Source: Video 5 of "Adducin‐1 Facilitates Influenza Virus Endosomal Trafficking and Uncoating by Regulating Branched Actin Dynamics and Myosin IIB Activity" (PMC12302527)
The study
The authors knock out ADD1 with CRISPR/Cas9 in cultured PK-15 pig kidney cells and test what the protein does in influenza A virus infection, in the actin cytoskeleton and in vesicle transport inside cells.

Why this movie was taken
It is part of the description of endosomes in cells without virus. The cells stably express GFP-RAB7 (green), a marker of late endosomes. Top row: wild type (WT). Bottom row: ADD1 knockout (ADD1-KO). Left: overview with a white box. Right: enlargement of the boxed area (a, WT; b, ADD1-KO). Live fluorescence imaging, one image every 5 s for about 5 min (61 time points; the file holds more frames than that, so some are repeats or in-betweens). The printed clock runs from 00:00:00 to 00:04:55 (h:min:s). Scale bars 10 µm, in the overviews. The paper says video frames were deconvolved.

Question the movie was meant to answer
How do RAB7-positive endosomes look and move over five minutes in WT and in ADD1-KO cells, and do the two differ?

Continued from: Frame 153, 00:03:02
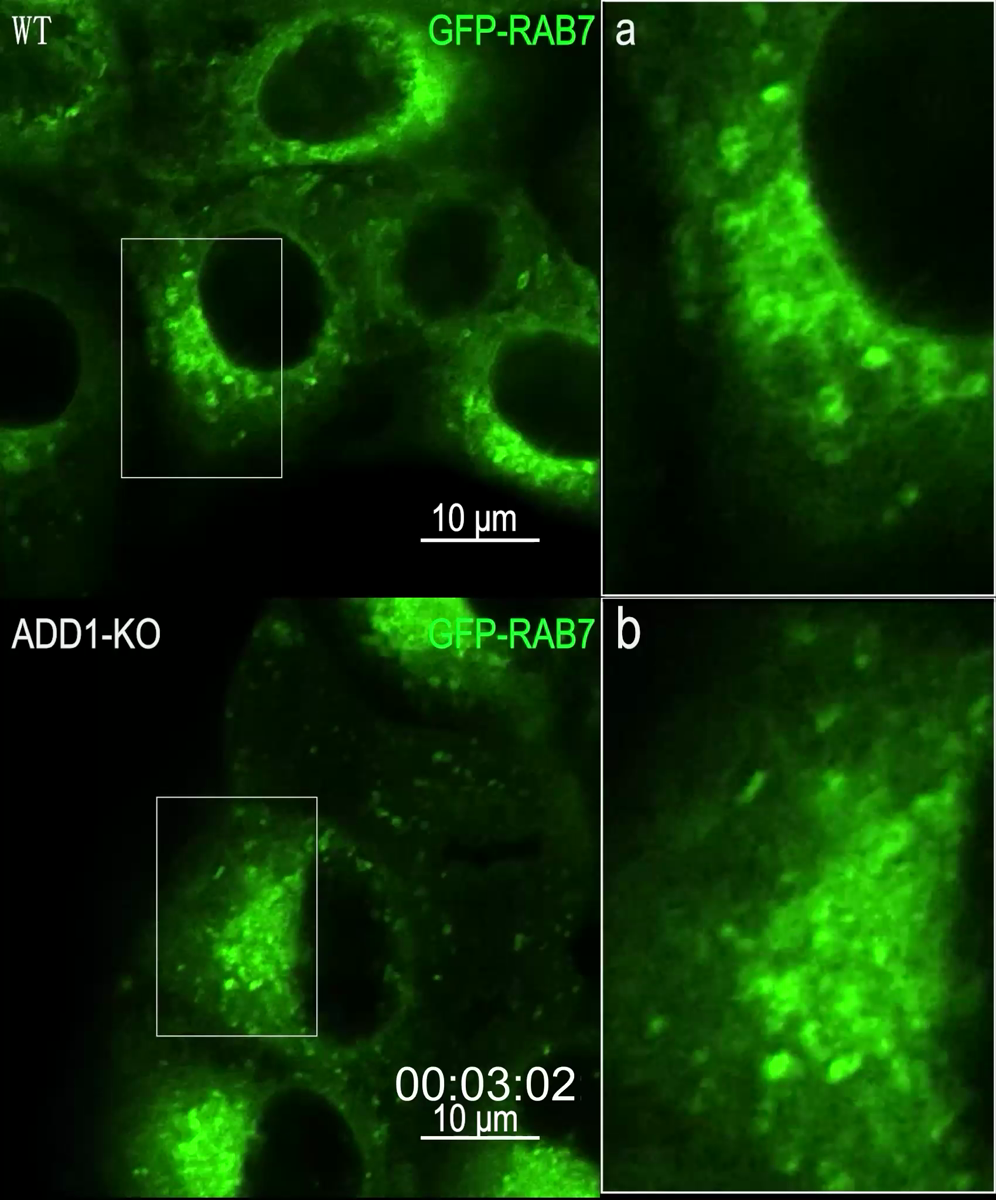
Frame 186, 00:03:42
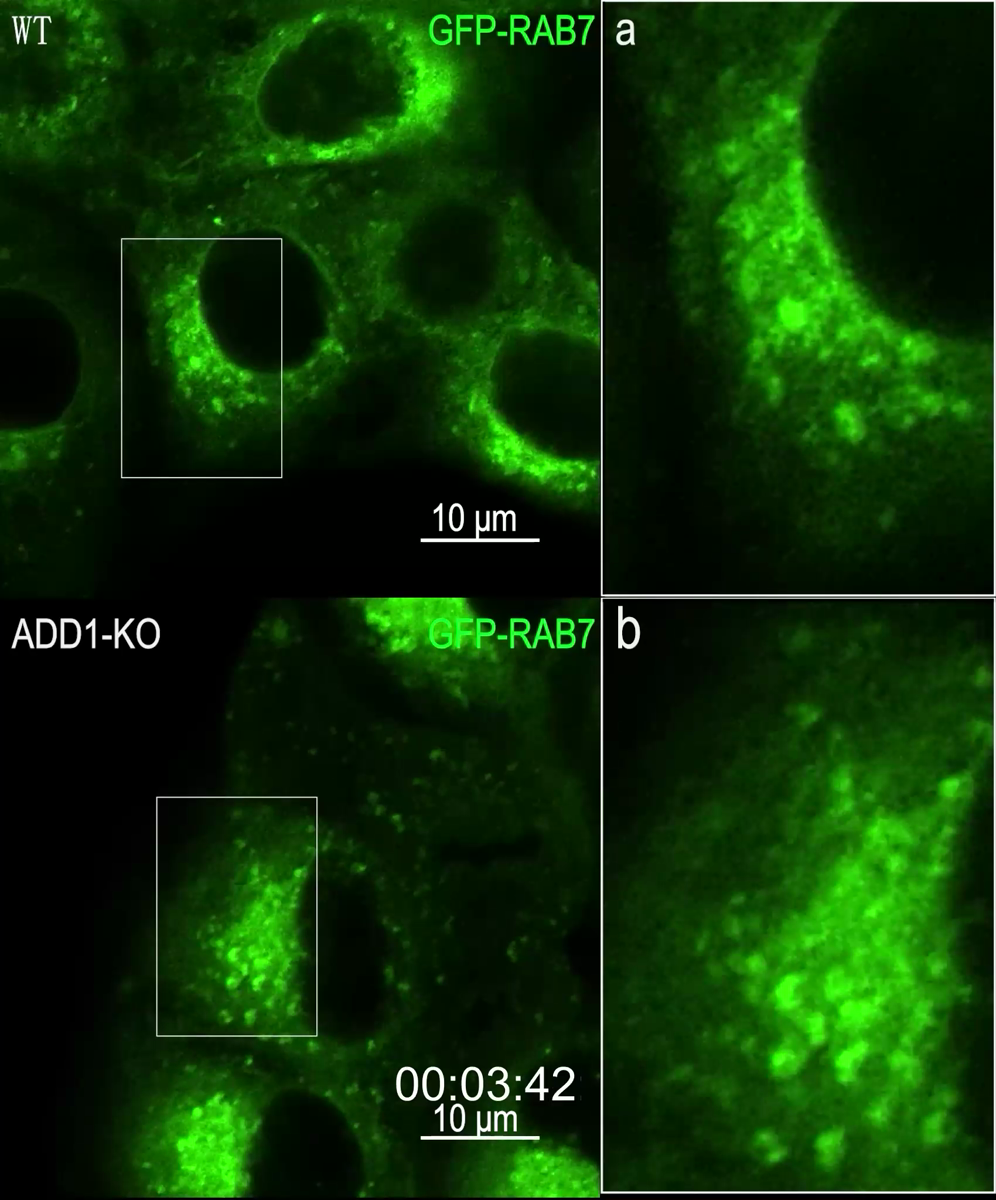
Parked late endosomes are released in both genotypes. In WT, the outer endosome that has kept its site since the start begins to waver by about half a micrometre at 3:07. By 3:27 it lies about 1.4 µm nearer the crescent, and it joins the fringe endosomes by 3:42. If the 5-s steps are linked correctly, its fastest step is about 0.3 µm/s, and the inward direction would suit dynein. Stop-and-go motion is therefore not special to the knockout.

In the knockout, the rod outside the cluster shortens into an oval by 3:09, shifting only about 0.3-0.4 µm back the way it came, then pauses until 3:15. This fits a stretched endosome relaxing as motor pull stops, though a rod turning in depth would also look shorter. It is gone from its site by 3:21 with no clear endpoint, so it may have run on or left focus. A vesicle about 2-3 µm away stays nearly fixed from about 3:12.

The two endosomes at the knockout cluster's lower edge and a larger one just inside keep their sites. A curved bridge appears among them around 3:28 and opens into separate bodies by 3:36, again favouring brief contact over complete fusion.

The WT endosomes parked at the other end of the crescent hold until 3:21, then fade into it by 3:42, while a bright body becomes distinct inside the crescent. Packing or focus changes could explain both. A ring-like fringe endosome stays put.

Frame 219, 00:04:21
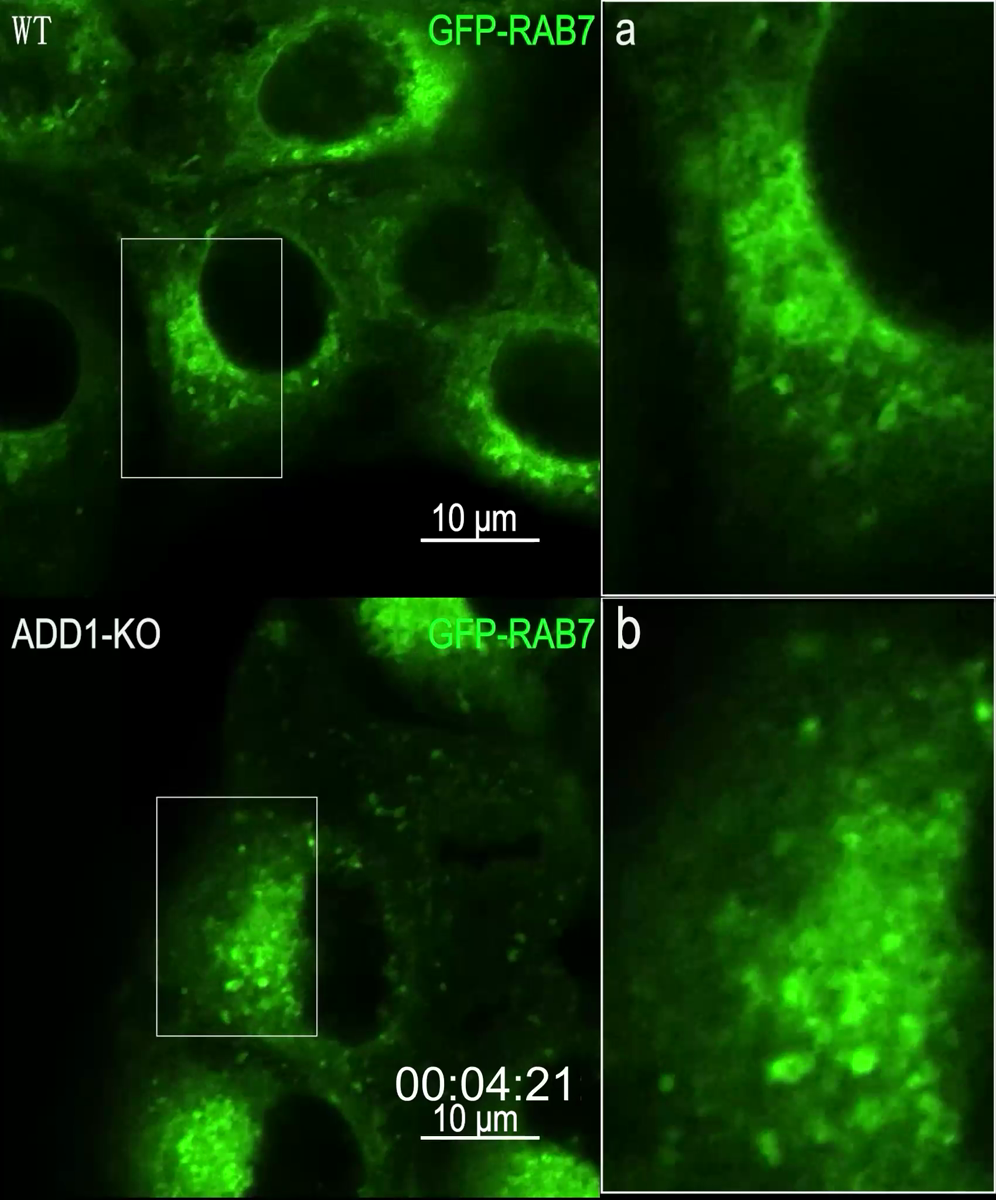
Late endosomes again combine long-lived anchoring with release, now most clearly in WT. A fringe endosome there, nearly fixed since about 1:54, resolves into two adjoining ring-like bodies by 3:52. They stand about 1.5 µm apart by 4:12, and one then creeps outward, about 1 µm beyond its old site by 4:21. This could be tethered neighbours coming loose or fission. The bright body inside the crescent becomes smaller and less regular around 4:02 but stays at its site, and a small bright vesicle becomes distinct nearby in the fringe.

In the knockout, the two endosomes at the cluster's lower edge keep their sites within less than a micrometre, but the outer one becomes a broad oval by 4:02 and stays so to 4:21. Fusion with a neighbour or a flattening pull could produce this, as could two unresolved endosomes. The larger one just inside stays put but grows less distinct.

At the knockout's nuclear edge, a beaded strand leading away from the pool is strongest at 3:48-3:55, then separates by 4:08, leaving a parked vesicle beyond it. A tubule breaking or vesicles dispersing along a shared track would fit. A curved profile off the flank at 3:55 is rod-like nearby by 4:08 and gone by 4:14, so it was short-lived or left focus. WT's fringe is at least as changeable here, giving no sign that ADD1 loss raises mobility.

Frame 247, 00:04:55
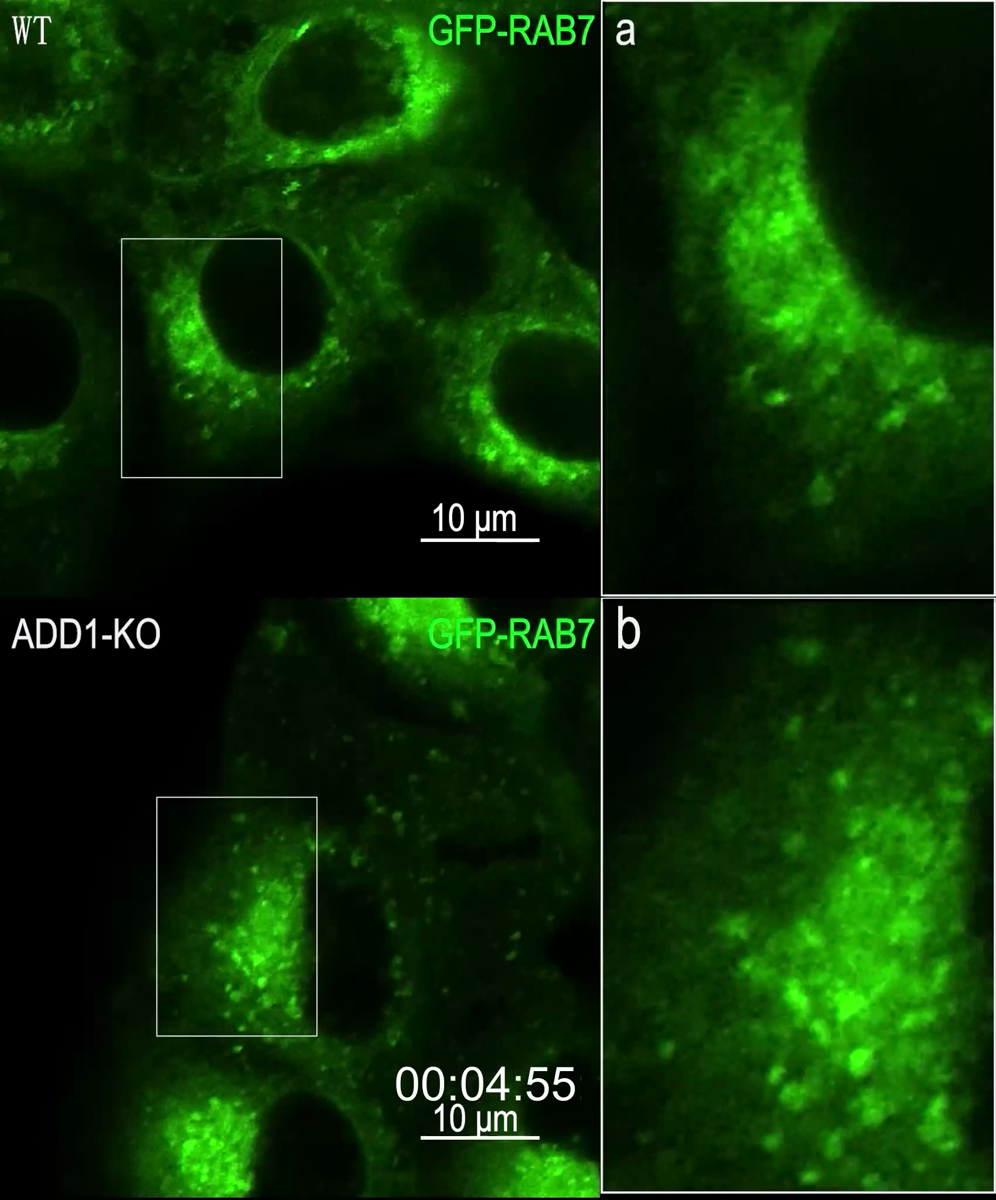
Late endosomes in both genotypes end the recording as they began it: a juxtanuclear pool persists while its edge members join, part, hold and move. In the knockout, the broad oval at the cluster's lower edge becomes angular and lobed by 4:32-4:38, then opens into smaller adjoining bodies by 4:55. This weakens lasting fusion and favours tethered neighbours, though fission or a focus change could look similar. Its inner companion holds its site within a fraction of a micrometre, so anchoring there clearly persists without ADD1.

In WT, the ring-like endosome released from the fringe travels on outward by about 1 µm between 4:26 and 4:38, then parks. Other fringe endosomes form a curved profile about 3 µm long around 4:32, which separates into ring-like bodies by 4:55. Alignment along a track or a brief tubule would fit. A small bright vesicle nearby stays within about a micrometre.

Over five minutes the knockout's pool and the nuclear edge beside it shift together by about 1 µm, probably slow movement of the cell, so its edge endosomes are anchored relative to the pool. RAB7 signal falls by about a quarter in both cells, presumably by bleaching, so late fading is weak evidence of loss. The boxed cells still differ mainly in organization: compact crescent in WT, broader cluster with more separate vesicles in the knockout. With one enlarged cell each, a modest effect on speed or on fusion and fission can't be excluded.

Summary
Late endosomes carry RAB7, which from other work recruits dynein and kinesin adaptors, so their position reflects opposing microtubule motors plus tethering, partly through actin. In both genotypes a juxtanuclear pool persisted from 0:00 to 4:55 while endosomes at its edge joined, parted, held and moved.

In WT, the pool stayed a compact crescent along the nucleus. A hooked chain formed by 0:30 and had broken up by 0:55. An outer endosome stayed within about a micrometre of its site for three minutes, then ran inward about 1.4 µm by 3:27. A ring-like fringe endosome, anchored for about two minutes, separated from a neighbour after 3:52, moved outward about 2 µm by 4:38 and parked.

In the boxed ADD1 knockout cell, the pool was broader, with more separate vesicles around it. A parked endosome probably ran 2.5-3 µm between 1:09 and 1:24 at about 0.2 µm/s, held, and probably doubled back by 3:02. Round endosomes at the cluster's lower edge kept their sites for minutes. One was a broad oval from 4:02 to 4:21 and had opened into smaller bodies by 4:55, favouring tethered neighbours over lasting fusion.

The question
The movie answers partly. How the endosomes look and move is fairly clear: vesicular, sometimes ring-like or rod-like, mostly anchored near the nucleus, with brief excursions and changing contacts (0:55, 2:27, 3:27). Movement shows no convincing difference: both cells have endosomes parked for minutes and released at up to about 0.3-0.4 µm/s. Separate endosomes take similar median steps (about 0.15 µm in WT and 0.19 µm in the knockout per 5 s), and how fast the pool's pattern changes overlaps between genotypes across the cells in view. Layout differs between the two boxed cells at 0:00 and still at 4:55: at half-maximum brightness the pool covers about 35-40 µm² in WT and 50-60 µm² in the knockout. But a second knockout cell has a tight pool, and in the paper's other virus-free RAB7 recording crescents and rounded clusters occur in both genotypes, so layout can't be credited to ADD1 loss. Few cells, crowding, bleaching of about a quarter and vesicles crossing focus leave modest effects on speed, size, fusion or fission open.

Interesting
1. A knockout neighbour is probably in metaphase: a RAB7-free bar about 8 µm long persists from 0:00 to 4:55, and its endosomes are dispersed, with no juxtanuclear pool. The pool may need the interphase microtubule array. ADD1 also supports spindle poles in other work (PMC6073210), but five minutes of one cell cannot show a delay. Confidence is moderate for metaphase. Test: DNA and tubulin labels in many dividing WT and knockout cells.

2. Endosomes in both genotypes hold their sites for minutes and then leave. Tethers, perhaps to the ER, could set this: in other work SNX19 tethers endolysosomes to the ER and lowers their motility (PMC8316374). The anchoring is fairly certain, the tether a guess. Test: co-image ER and actin, then acutely depolymerize actin or deplete contact-site proteins.

3. Apparent joining, including the knockout's broad oval, tends to reverse within tens of seconds. This could be repeated docking or brief fusion followed by fission. Confidence is moderate for reversal, low for mechanism. Test: fast volumetric super-resolution imaging with two differently loaded endocytic cargoes, scoring content mixing in both genotypes.

